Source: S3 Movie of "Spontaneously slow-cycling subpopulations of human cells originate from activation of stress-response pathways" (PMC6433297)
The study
The authors use live imaging and RNA sequencing in MCF10A cells, a non-transformed human epithelial line, to study why cells of one population differ in cell-cycle length, and how the ability to enter quiescence relates to the fate of cells under stress.

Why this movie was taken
It is one of four survival movies, comparing wild-type with p21-/- cells, in control medium (DMSO) or under unfolded protein stress. This one shows wild-type cells treated with 1 μM ganetespib at the start of the movie. Single greyscale panel. The cells express DHB-mVenus, a CDK2 activity sensor read as the cytoplasmic-to-nuclear ratio of fluorescence: a nucleus brighter than the cytoplasm means low CDK2 activity, a darker nucleus means high activity. Wide-field imaging, 10x objective, one frame every 12 min. The printed clock runs from 0.2 to 36 h (180 frames), although the caption says 50 h. No scale bar.

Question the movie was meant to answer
What happens to wild-type cells over time under unfolded protein stress: do they survive, divide or die, and when?

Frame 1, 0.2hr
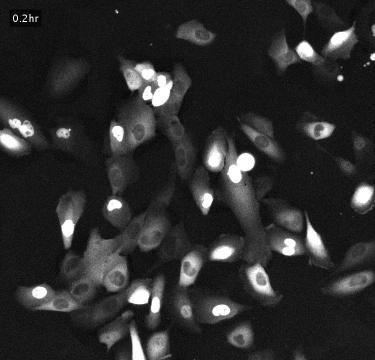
These MCF10A breast epithelial cells are an unsynchronised, subconfluent population, spread singly and in loose groups, each at its own point in the cell cycle. CDK2 drives cells toward and through DNA replication, and p21 holds it back. When CDK2 phosphorylates DHB-mVenus, the sensor is exported from the nucleus; when CDK2 is quiet, it accumulates there.

Ganetespib inhibits HSP90, the chaperone that folds and stabilises many kinases and signalling proteins. Its loss should burden protein folding and, from other work, trigger the heat-shock response while growth-signalling kinases decline. The test is whether cells with intact p21 can leave the cycle and survive, or instead keep dividing or die.

At 0.2 h the drug has had little time to act, so this is essentially the starting state. Many cells have intensely sensor-filled nuclei, marking low CDK2 activity (newly divided or quiescent; one frame cannot say which). Others have nuclei darker than their cytoplasm, so CDK2 is active and they are probably in S or G2. Total brightness also reflects expression level, and saturated nuclei hide the exact ratio. Most cells are flat and attached. One compact, bright sphere in the central group could be mitotic or dying, and a few lumpy bright bodies may be earlier cell debris or abnormal nuclei.

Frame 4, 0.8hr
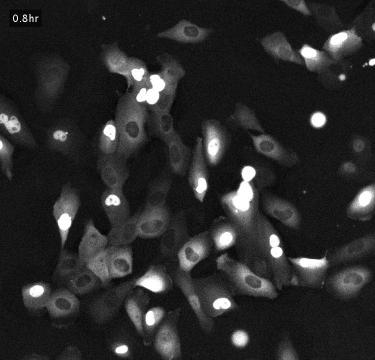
Cells already late in the cycle are carrying on into and through mitosis, so HSP90 inhibition has not yet blocked division. Two well-separated cells, one toward the right and one at the lower edge of the group, began with sensor-depleted nuclei, indicating high CDK2 activity and consistent with G2. Each then lost its nuclear boundary, spread the sensor evenly through the cell and rounded up within one or two frames. That fits nuclear envelope breakdown and mitotic rounding; in these rounded cells the sensor ratio no longer reports CDK2.

Two other cells are already dividing. The central sphere was most likely mitotic: between 0.6 and 0.8 h it was replaced by a smaller sphere joined to a second bright body, as in cytokinesis, although a neighbour's bright nucleus overlaps. In the upper cluster, a bright cell rounds by 0.4 to 0.6 h and becomes a two-lobed body at 0.8 h, probably another cytokinesis among crowded bright nuclei.

Elsewhere, low-CDK2 cells keep sensor-filled nuclei, and several cells reshape their edges and migrate. I see no clear new death. These cells probably committed to division before the drug could deplete HSP90 clients.

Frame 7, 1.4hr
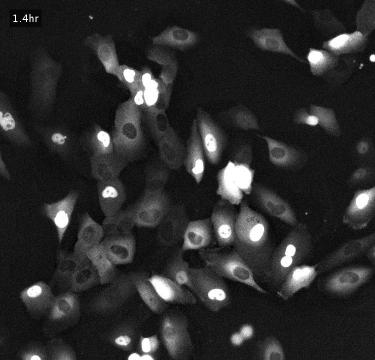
The cells that entered mitosis now finish it, so spindle assembly, chromosome separation and cytokinesis still work about an hour into HSP90 inhibition. The rounded cell at the lower edge of the group has split by 1.0 h, and its daughters stay round through 1.4 h. The isolated cell to the right elongates at 1.0 h, divides by 1.2 h and is flattening by 1.4 h. A sphere at the bottom edge of the field, round by 1.0 h, also appears to be two bodies by 1.4 h. None stalls as a rounded cell, which argues against a prolonged spindle-checkpoint arrest.

The central bright pair spreads into two adjoining, ruffled cells, supporting the earlier reading of cytokinesis as daughters re-attach. The neighbour that overlapped them is now clear, with a sensor-filled nucleus and low CDK2. Small dark inclusions beside that nucleus may be vacuoles, but one cell cannot tie them to folding stress.

The new daughters' CDK2 state is not yet readable: their nuclei are re-forming or the signal is saturated. Most interphase cells keep their sensor pattern, and I see no clear death.

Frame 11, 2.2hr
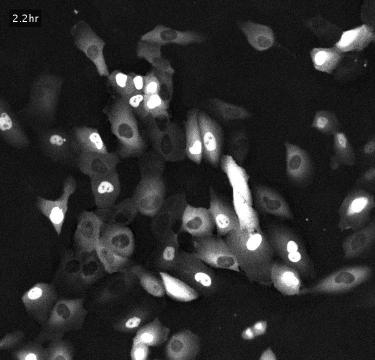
The daughters of the recent divisions are leaving mitosis and entering G1 with CDK2 off. In the pair on the right, the nuclei become readable at about 2.0 h and are brighter than the cytoplasm by 2.2 h, so imported sensor is no longer being exported. The probable upper-cluster daughters, still one bright mass at 1.6 h, are likewise two cells with distinct sensor-filled nuclei by 2.0 h. Mitotic exit normally resets CDK2 this way, so low CDK2 here does not yet mean drug-induced quiescence. The pair below the group is still compact, but bright spots have appeared in both daughters, probably re-formed nuclei refilling with sensor.

The central daughters stretch into a narrow strip against the cell with inclusions, and the probable daughters at the bottom edge also spread. Adhesion and cytoskeletal remodelling therefore still work two hours into HSP90 inhibition.

Cells with sensor-depleted nuclei mostly keep them, so CDK2 remains active there. I see no clear new mitotic entry, which may be chance over 48 min, and no clear death.

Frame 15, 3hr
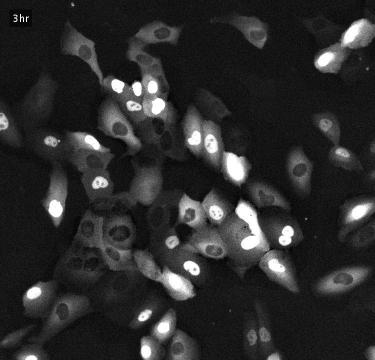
The newborn daughters are completing separation and settling into G1, so the last steps of division still work three hours into HSP90 inhibition. The central sisters, side by side in one strip at 2.2 h, pull apart by 2.4 h, stay joined by a narrow contact and are clearly separate by 2.8 h. That could be the midbody bridge breaking or simply loss of adhesion; 10x cannot tell. One sister stays compact while the other stretches across the large neighbour. Their saturated signal still hides CDK2 state.

The lower pair flattens abruptly by 2.4 h into two slender cells whose nuclei are brighter than their cytoplasm, confirming low CDK2, like the right-hand pair.

Cells with sensor-depleted nuclei keep CDK2 active, yet I have seen no clear mitotic entry since about 1 h. After about five divisions in the first hour and a half, such a gap makes a G2 delay plausible, perhaps through loss of HSP90-dependent mitotic kinases. I see no clear death.

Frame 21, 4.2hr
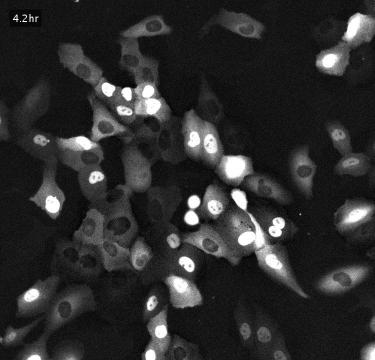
At least one cell is still able to enter mitosis and divide three to four hours into HSP90 inhibition, so a complete G2 block no longer fits. A cell in the middle of the group still has a sensor-depleted, lobed nucleus through 3.4 h, consistent with G2 and high CDK2. It rounds up by 3.6 h, stays round through 4.0 h, and is two equal, compact bodies by 4.2 h. Rounding to division takes less than an hour, so its spindle and cytokinetic machinery still work, with no sign of checkpoint arrest. One entry among many high-CDK2 cells still leaves a partial G2 delay possible.

The central sister that was stretching thins further, its ends joined by a narrow neck, while the compact one spreads until its nucleus stands out against a dimmer cytoplasm, suggesting low CDK2. The right-hand pair remains attached, but the lower daughter's nucleus stands out less from its cytoplasm; this could be CDK2 rising or just flattening. I see no clear death.

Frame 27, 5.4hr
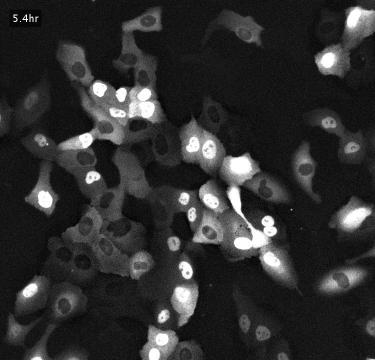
The daughters of the mid-group division re-enter G1 quickly, so mitotic exit and nuclear import still work about five hours into HSP90 inhibition. They are round at 4.2 h, begin spreading by 4.6 h, and by 5.0 h each has a compact, sensor-filled nucleus with dark spots, probably re-formed nucleoli, above a much dimmer cytoplasm. CDK2 is therefore low, but as before this is the normal reset after mitosis and not yet evidence of p21-enforced quiescence.

The lower daughter of the right-hand pair again has a nucleus clearly brighter than its cytoplasm, so its earlier loss of contrast was probably a shape change and not CDK2 rising. Both sisters remain in low CDK2 roughly four hours after dividing.

The stretched central sister gathers more of its body at its lower end but keeps its thin neck. High-CDK2 cells mostly hold their state, with no clear new mitosis, so slowed G2 progression remains possible. I see no clear death.

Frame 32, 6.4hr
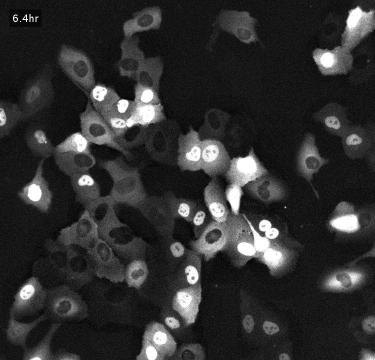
At least one cell appears to raise CDK2 activity six hours into HSP90 inhibition, so the drug has not held the whole population in low-CDK2 arrest. In a mid-group cell whose nucleus had been nearly indistinguishable from its cytoplasm, a darker nucleus gradually emerges, the nuclear signal falling from about level with the cytoplasm at 5.4 h to about 0.85 of it by 6.4 h. That fits sensor export as CDK2 rises, perhaps approaching or progressing through S, although the cell flattens over the same period and this could unmask a nucleus already depleted. The cell beside the vacuolated one simply keeps its dark oval nucleus, so its CDK2 stays high.

The sister stretched across the large neighbour is pulled to the limit: its neck thins and by 6.2 h no longer visibly joins the two parts, the upper piece drawing into a teardrop while the lower keeps a tapering tail. That suggests tension from opposing traction. A thread too fine to see at 10x may still connect them; saturation hides whether each part has a nucleus.

The recent mid-group daughters keep sensor-filled nuclei and low CDK2. I see no clear mitosis or death, so a partial G2 delay remains plausible.

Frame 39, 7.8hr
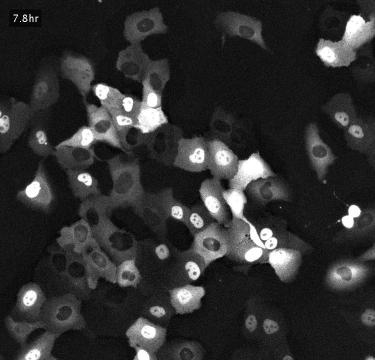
A cell near the right edge shows that G2-to-M passage and cytokinesis still work more than seven hours into HSP90 inhibition. It is spread at 6.8 h, contracts by 7.0 h, is spherical by 7.4 h with thin retraction fibres still anchored to the substrate, and becomes two round daughters by 7.8 h. That is under an hour, with no sign of spindle-checkpoint arrest. Mitoses have become sparse but not absent, so a partial G2 delay remains plausible.

A cell at the upper left behaves differently. Its sensor-depleted nucleus blurs over about an hour until sensor looks nearly uniform by 7.4 h, yet nucleolus-like dark spots remain and it neither rounds nor divides, so this is probably not mitosis. The cell pulls in its edges over the same time, so thicker cytoplasm above the nucleus could hide it; a fall in CDK2 is the alternative.

The teardrop and its lower partner are visibly joined again by about 7.6 h, so their separation was apparent or not final. Most low-CDK2 daughters remain low, and I see no clear death.

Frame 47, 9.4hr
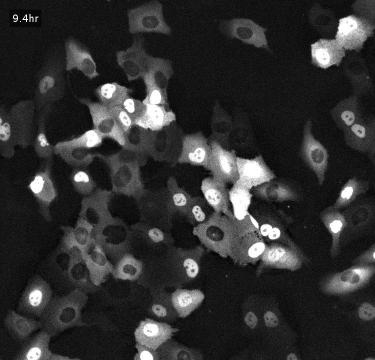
The latest daughters finish mitotic exit and switch CDK2 off, so even nine hours into HSP90 inhibition, re-attachment and nuclear import still work. The right-edge pair is round at 7.8 h, spreads within one or two frames and moves apart. By 8.8 h each has a nucleus far brighter than its cytoplasm, and this persists at 9.4 h. This is again the normal post-mitotic reset; p21-dependent quiescence would show as failure to raise CDK2 later.

The upper-left cell shows a distinctly sensor-depleted nucleus again from 8.6 h as it re-spreads, so its CDK2 probably stayed high while cell thickness hid the nucleus.

The stretched central sister proves to be one cell: from about 7.8 h its lower body drains through the neck into the enlarging upper body, leaving only a shortening tail by 9.4 h, so it releases its far end and retracts. In the left cluster, a low-CDK2 cell draws in to a small rounded shape around its nucleus, perhaps losing adhesion, but it is intact.

High-CDK2 cells remain common, yet I see no new mitosis, consistent with slowed G2 progression, and no clear death.

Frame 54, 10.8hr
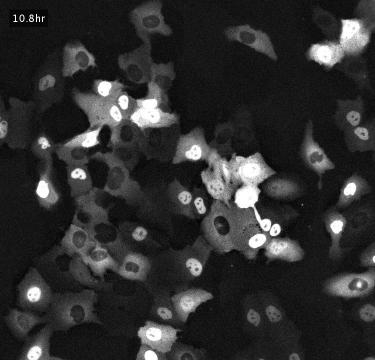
Several cells now change CDK2 state without dividing, nearly eleven hours into HSP90 inhibition. Beside the bright central group, one cell's dark nucleus gradually fills between 9.6 and 10.6 h while the cell stays a flat oval. A high-CDK2 cell in the upper cluster does the same, its nuclear signal rising from about 0.6 of the cytoplasm at 9.2 h to about equal by 10.0 h. Neither rounds, so falling CDK2, perhaps through p21 or cyclin loss, fits better than mitotic entry, though thickening can also hide a nucleus.

Two neighbouring central cells go the other way. Their sensor-filled nuclei dim toward the cytoplasm, nucleoli still visible; in the lower one the nucleus loses at least a fifth of its signal between 9.4 and 10.8 h as the cytoplasm brightens. Contraction, which also opens gaps and ragged edges between them, would not by itself dim a nucleus, so CDK2 is probably rising.

In the lower-left cluster another sensor-depleted nucleus vanishes abruptly between 10.6 and 10.8 h, suggesting mitotic entry. The retracting central sister rounds further but keeps its thin process. The mid-group daughters hold low CDK2 almost seven hours after division, still within a possible G1. I see no clear death.

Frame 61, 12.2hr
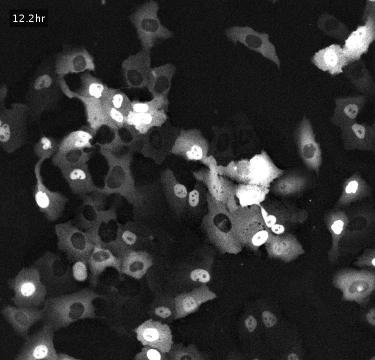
The first sign of a slowed mitosis appears now, so HSP90 inhibition may be starting to impair spindle or checkpoint function. In the lower-left cluster, the cell whose nucleus vanished at 10.8 h rounds up by 11.2 h, confirming mitotic entry. It remains a single round body through 12.0 h and is only elongating at 12.2 h, possibly in early anaphase. Earlier cells rounded and divided in under an hour; this one has taken longer, as delayed chromosome alignment would predict, though one cell cannot establish a trend.

The oval cell beside the central group stays flat and undivided with sensor spread evenly across it, as falling CDK2 would leave it, and the upper-cluster cell that lost its dark nucleus does likewise. Of the two central cells whose nuclei emptied, the upper stretches toward the bright group and by 12.0 h its nucleus looks no brighter than its cytoplasm.

The retracted central sister spreads into an angular shape, so its rounding was reversible. The mid-group daughters hold low CDK2 about eight hours after division, while many neighbours keep it high. I see no clear death.

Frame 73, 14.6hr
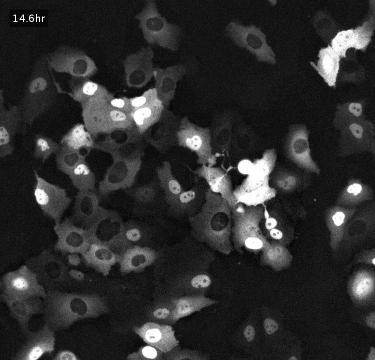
Mitosis is slowing, though not always failing, which suggests HSP90 inhibition now hampers spindle assembly or chromosome alignment. In the bright central group, a spread cell with a faintly darker nucleus, consistent with high CDK2, retracts between 12.6 and 13.0 h. It is probably the upper of the two cells whose nuclei emptied from about 9.6 h; three hours is short for a whole S phase, so it may have copied its DNA already. It becomes a sphere trailing beaded retraction fibres and is still undivided at 14.6 h, about 1.6 h later. Earlier cells finished within an hour, so a spindle-checkpoint delay is likely; saturation hides the chromosomes, and early death remains possible.

The slow lower-left cell does divide, by 12.4 h: it spreads by about 13.0 h, and two small sensor-filled nuclei emerge by 13.4 h, so CDK2 has reset after a delayed mitosis.

A high-CDK2 cell at the right edge switches CDK2 off instead. Its dark nucleus fills between 12.2 and 12.8 h and is brighter than its cytoplasm by about 14 h, without division. The mid-group daughters still hold low CDK2 some ten hours after dividing, making quiescence more plausible, though p21's role cannot be read here. I see no clear death.

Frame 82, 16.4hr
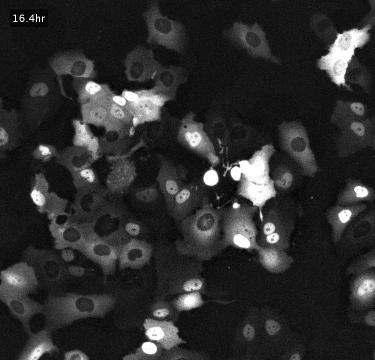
Mitosis now takes hours, yet it can still finish, which fits HSP90 inhibition impairing spindle assembly or chromosome alignment. The sphere that rounded beside the central group at about 13.0 h stays undivided through 16.2 h and becomes two abutting bodies at 16.4 h. That is probably cytokinesis after more than three hours, making early death less likely. Its neighbour, the lower of the two cells whose sensor-filled nuclei emptied at about 10 h, contracts at 15.4 h, then becomes a teardrop and, by 16.2 h, a sphere with beaded retraction fibres, probably entering mitosis about six hours after its CDK2 began to rise.

In the left cluster, a high-CDK2 cell abruptly shrinks at 16.4 h, loses its nuclear outline and turns granular. This could be mitotic entry or the first death, by blebbing.

A bright upper-cluster cell shifts sensor from nucleus to cytoplasm from about 14.6 h, most of it within half an hour, until by 16.4 h its nucleus is no brighter than its surroundings. This suggests rising CDK2, though such speed could also mean a leaking nuclear envelope. The mid-group daughters remain low-CDK2 twelve hours after division, strengthening the case for quiescence.

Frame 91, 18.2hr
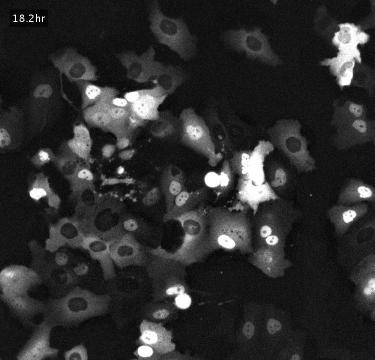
Cell death is now clear for the first time, about 17 hours into HSP90 inhibition. The granular left-cluster cell was dying, not entering mitosis: it shrinks at 16.6 h and breaks into separate bright fragments by 17.0 h, leaving debris. That rapid shrinkage and fragmentation resembles apoptosis, though caspase activity is not measured. It had high CDK2 beforehand; one cell cannot establish a link.

Mitoses still range from near-normal to faulty. Just above the dying cell, another high-CDK2 cell loses its dark nucleus at 16.8 h, rounds by 17.2 h and is two bodies by 18.2 h, little over an hour. The delayed central mitosis finishes, but probably with faulty chromosome segregation: one apparent daughter separates by 17.4 h with a lobed, sensor-filled body above dim cytoplasm, and another, beside the bright group, shows several bright lobes by 18.2 h, suggesting multilobed nuclei with CDK2 reset. Its neighbour remains a sphere after two hours, consistent with mitotic delay.

A high-CDK2 cell curves around a widening dark gap from 17.6 h, perhaps because contraction weakens contacts, although an unlabelled cell could occupy it. The mid-group daughters still hold low CDK2 fourteen hours after division, intact and attached, as surviving quiescent cells would.

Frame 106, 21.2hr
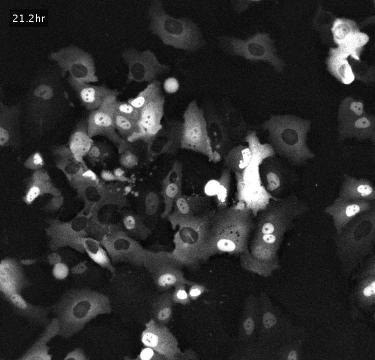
Many cells still attempt mitosis around 20 hours into HSP90 inhibition, which argues against a complete G2 block, but several stall. Below the central group, a cell already round at 18.2 h divides by 19.8 h; its daughters spread slightly and have compact, sensor-filled nuclei by 21.2 h, so CDK2 resets. In the lower-left cluster, a cell rounds between 19.2 and 19.8 h and is still undivided at 21.2 h. A high-CDK2 cell beside the upper cluster retracts and becomes a sphere by 21.2 h, probably entering mitosis. The delayed central sphere persists five hours after rounding, consistent with prolonged arrest or early death.

In two upper-cluster cells, nuclei that barely exceeded their cytoplasm gradually become distinctly brighter without division. CDK2 is probably falling, perhaps through p21, although cytoplasmic thinning could contribute.

The mid-group sisters remain attached with low CDK2 seventeen hours after dividing. The cell curved around the dark gap spreads again, so its contraction was reversible. I see no clear new death.

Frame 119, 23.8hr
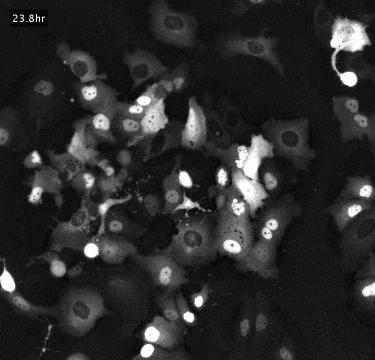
Mitotic stress and cell loss are now more evident about a day into HSP90 inhibition. The central sphere finally divides, abnormally, more than five hours after rounding: it stretches from 21.4 h into a strip and parts by 22.4 h into a compact body, oval by 23.0 h, and a second cell with a multilobed nucleus and low CDK2. That suggests faulty chromosome segregation.

The sphere beside the upper cluster divides by 22.6 h, and its daughters spread. A high-CDK2 cell in the lower group rounds between 21.2 and 22.0 h and stays undivided to 23.8 h, as does the older lower-left sphere after more than four hours. At the upper right, a cell's dark nucleus disappears at 23.6 h and it rounds by 23.8 h, probably entering mitosis.

Death takes cells in both CDK2 states. A high-CDK2 left-cluster cell turns granular at 21.4 h and is a branched, shrunken body by 22.6 h. One mid-group sister, low in CDK2 since its birth at 4.2 h, turns granular from 23.2 h and collapses into a star-shaped remnant by 23.8 h; its sister remains intact. Low CDK2 therefore does not guarantee survival.

The bright upper-cluster cell holds sensor in its nucleus from 21.6 to 23.4 h, then loses that contrast by 23.8 h, so its CDK2 seems to rise again.

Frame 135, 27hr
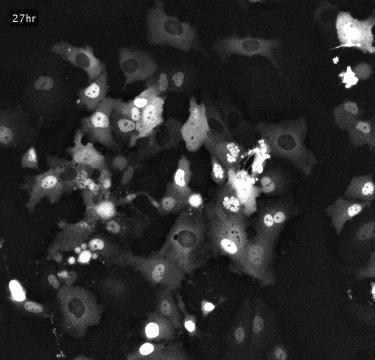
Death now accelerates, and it takes cells that had stalled as spheres as well as cells still spread. The bright lower-left sphere blebs at 24.4 h and scatters into round bodies by 25.4 h, an apoptosis-like end to what was probably a mitotic arrest of over two hours. The upper-right sphere loses its neck and fragments at 26.6 h after a similar arrest. A spread low-CDK2 cell in the left cluster turns granular at 26.6 h, and the upper cell of the bright central pair is spread then but a beaded remnant on retraction fibres by 27 h. The star-shaped mid-group cell and the branched left-cluster body condense into small smooth spheres, as dying cells do.

Other stalled cells still divide. The older lower-left sphere splits at 24.4 h after about five hours; a left-edge cell, round from 24.2 h, cleaves at 26.6 h. The compact central oval, one product of the abnormal division, spreads by 24.8 h around a lobed, sensor-filled nucleus: low CDK2.

The bright upper-cluster cell switches repeatedly: its nucleus is darker than its cytoplasm from 24.4 to 26 h, then brighter again by 27 h. Several low-CDK2 pairs stay attached, but flat high-CDK2 cells survive too, so low CDK2 alone does not predict survival here.

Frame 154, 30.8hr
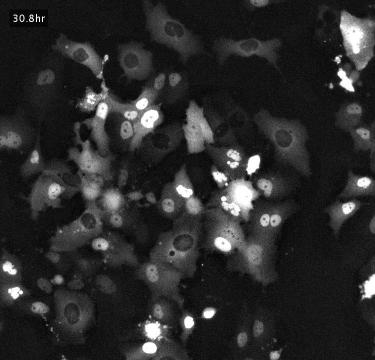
About 30 hours into HSP90 inhibition, cells are still dying from interphase as well as after failed mitosis. A low-CDK2 cell at the left of the upper cluster is attached with a sensor-filled nucleus through 30.0 h, contracts at 30.2 h, and is granular debris with a beaded strand by 30.8 h. A bright cell near the bottom bursts into radiating blebs at 30.6 h, both apoptosis-like. A multilobed daughter of the slow central mitosis is also shrinking by 30.8 h.

Abnormal division products settle into interphase. The left-edge cell that cleaved at 26.6 h looks like a single oval at 27.0 h, and from 27.4 h two clumped, multilobed nuclei lie in what looks like shared cytoplasm. Segregation errors would give such nuclei, and the furrow may have regressed, though abutting daughters would look alike.

Another cell leaves the active state without dividing: the bright upper-cluster cell's sensor floods its nucleus by 27.6 h and stays there, as it had a few hours earlier, so CDK2 has fallen again, perhaps through p21 or cyclin loss.

The beaded central cell condenses into a smooth, compact body that neither spreads nor divides, so it is probably dead; its lower partner contracts into a ragged sphere. Many flat high-CDK2 cells and several low-CDK2 pairs remain attached, so survival still spans both states.

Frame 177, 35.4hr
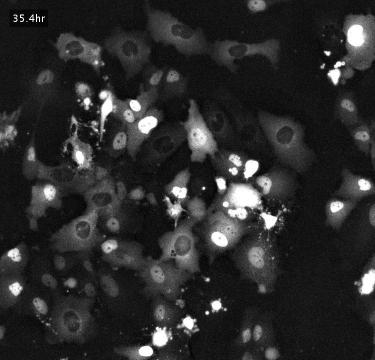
Death reaches several more low-CDK2 cells between 31 and 35 hours of HSP90 inhibition, so having CDK2 off does not by itself protect a wild-type cell. In the upper cluster, a cell with a sensor-filled nucleus is intact at 32.4 h and blebbing by 33 h. The closely paired nuclei below the bright group, perhaps one binucleate cell, collapse into a spiky remnant between 33.8 and 34.6 h. The remaining mid-group sister, low in CDK2 for thirty hours since its birth, turns granular at 34.6 h, and a low-CDK2 cell at the left edge becomes ragged by 35.4 h. Each was spread beforehand, so these are interphase deaths, apoptosis-like and fast once begun. Near the bottom, the two daughters of the 19.6 h mitosis, which never spread well and kept sensor-filled nuclei, bleb at 31.4 and 35.4 h.

CDK2 activity also falls without division. The bright cells above the central group and at the upper right shift sensor into their nuclei over hours, probably through p21 or cyclin loss. A left-cluster cell does likewise by 33.8 h, then shrivels.

Flat high-CDK2 cells largely persist, alongside other low-CDK2 cells. Whether p21 improves survival needs the p21-/- movie.

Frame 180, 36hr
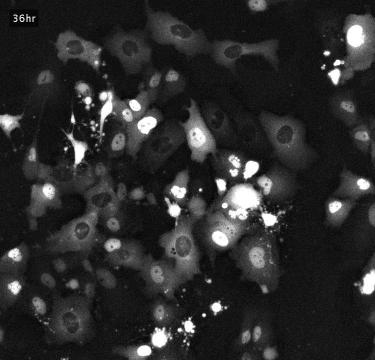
Dying cells near the left edge now condense, so their death continues as shrinkage after the ragged phase. The left-edge cell, ragged and granular at 35.4 h, draws into a star shape by 35.6 h and a dense, spiky body by 36 h. The shrivelled left-cluster cell still has a brighter nucleus at 35.6 h, then loses that contrast as it contracts by 35.8 h. Its nuclear envelope may be failing, though saturation and thickening could also hide the nucleus. The granular mid-group cell compacts into a small body as its sister did after 23.8 h, so smooth, compact bodies here are a late stage of dying. Near the bottom, the blebbed daughter of a slow mitosis disperses into beads.

I see no clear new mitosis. At 36 h the outcome is mixed: some cells divided, some stalled or segregated badly, and others died. Flat high-CDK2 cells and several low-CDK2 cells remain attached, the latter probably quiescent or in a prolonged G1. Their later survival and p21's role cannot be judged from this movie alone.

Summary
These MCF10A cells began as an unsynchronised population, some with low CDK2 activity (sensor in the nucleus) and others with high activity (sensor exported). Ganetespib blocks HSP90, on which many kinases depend for folding. About five cells divided in the first 1.4 h, then only two more by eight hours, each rounding and dividing in under an hour and resetting CDK2. From about 11 h mitosis lengthened: one cell took over an hour, one that rounded at 13 h divided around 16.4 h, and others divided after about five hours (22.4 and 24.4 h), although one at 18.2 h was near-normal. Some late divisions left multilobed nuclei, as faulty spindle function would; other mitotic spheres died without dividing. From about 9.6 h several cells lost CDK2 activity without dividing, perhaps through p21 or cyclin loss, while two central cells raised it and then entered mitosis. The first clear death came at about 17 h, and deaths increased after 23 h, from prolonged mitosis and from both CDK2 states in interphase. Pairs born at about 1.0, 1.2 and 7.8 h appear to stay attached with low CDK2 to 36 h, probably quiescent, but both sisters born at 4.2 h died with CDK2 low (from 23.2 and 34.6 h). Many cells remained attached at 36 h.

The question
Wild-type cells do all three. They divide mainly early (0.8–1.4, 4.2 and 7.8 h), with slower or abnormal divisions continuing to 26.6 h. Clear death begins at 16.4–17 h and becomes frequent from about 23 h (21.4–23.8, 24.4–27, 30–31.4 and 32.4–36 h). Many cells survive to 36 h, including low-CDK2 pairs and flat high-CDK2 cells. The movie answers this partly. Timing and fates are visible, but no survival fraction was counted, cells move and enter or leave the field, saturation hides some lineages, and death is judged by shape alone. The clock stops at 36 h although the caption says 50 h. In the companion movies, DMSO-treated wild-type cells multiply from a sparser start, with rounded cells usually dividing within an hour; ganetespib-treated p21-/- cells mostly keep sensor-depleted nuclei and by 30–36 h are largely debris. One field each suggests that ganetespib causes the mitotic delay and most of the death, and that p21 improves survival, but counts across fields are needed.

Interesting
1. Flat cells with sensor-depleted nuclei persist throughout, including at 36 h. Some may be held in S or G2 with CDK2 active, perhaps because HSP90-dependent mitotic kinases are lost; ganetespib causes G2/M arrest with less CDK1 and cyclin B1 in gastric cancer lines [PMC4669753]. I am moderately sure of the pattern, less of individual identities. Tracking with PCNA or FUCCI reporters, plus EdU and cyclin B1 staining, would place them in the cycle.

2. Several cells move sensor into the nucleus over hours without dividing (about 9.6–14, 18–21 and 31–35 h). This could be cell-cycle exit from G2 with replicated DNA; ganetespib induces p21 in colorectal cancer lines [PMC4259452]. One upper-cluster cell even switches back and forth (nuclear to 14.4 h, cytoplasmic or even at 16.4 h, nuclear at 21.6–23.4 h, cytoplasmic at 24.4–26 h, nuclear from 27 h). The shifts are clear, the cause unknown. A p21 reporter, DNA content and the p21-/- movie would test it; nuclear-envelope and import reporters would check that the sensor still reports CDK2.

3. Mitosis lengthens with exposure, and multilobed nuclei follow. HSP90 loss may disturb kinetochores or spindles. I am fairly sure of longer mitoses in several cells, less of the mechanism. H2B and tubulin imaging, with an MPS1 inhibitor to remove the checkpoint, would show whether misalignment causes the delay.

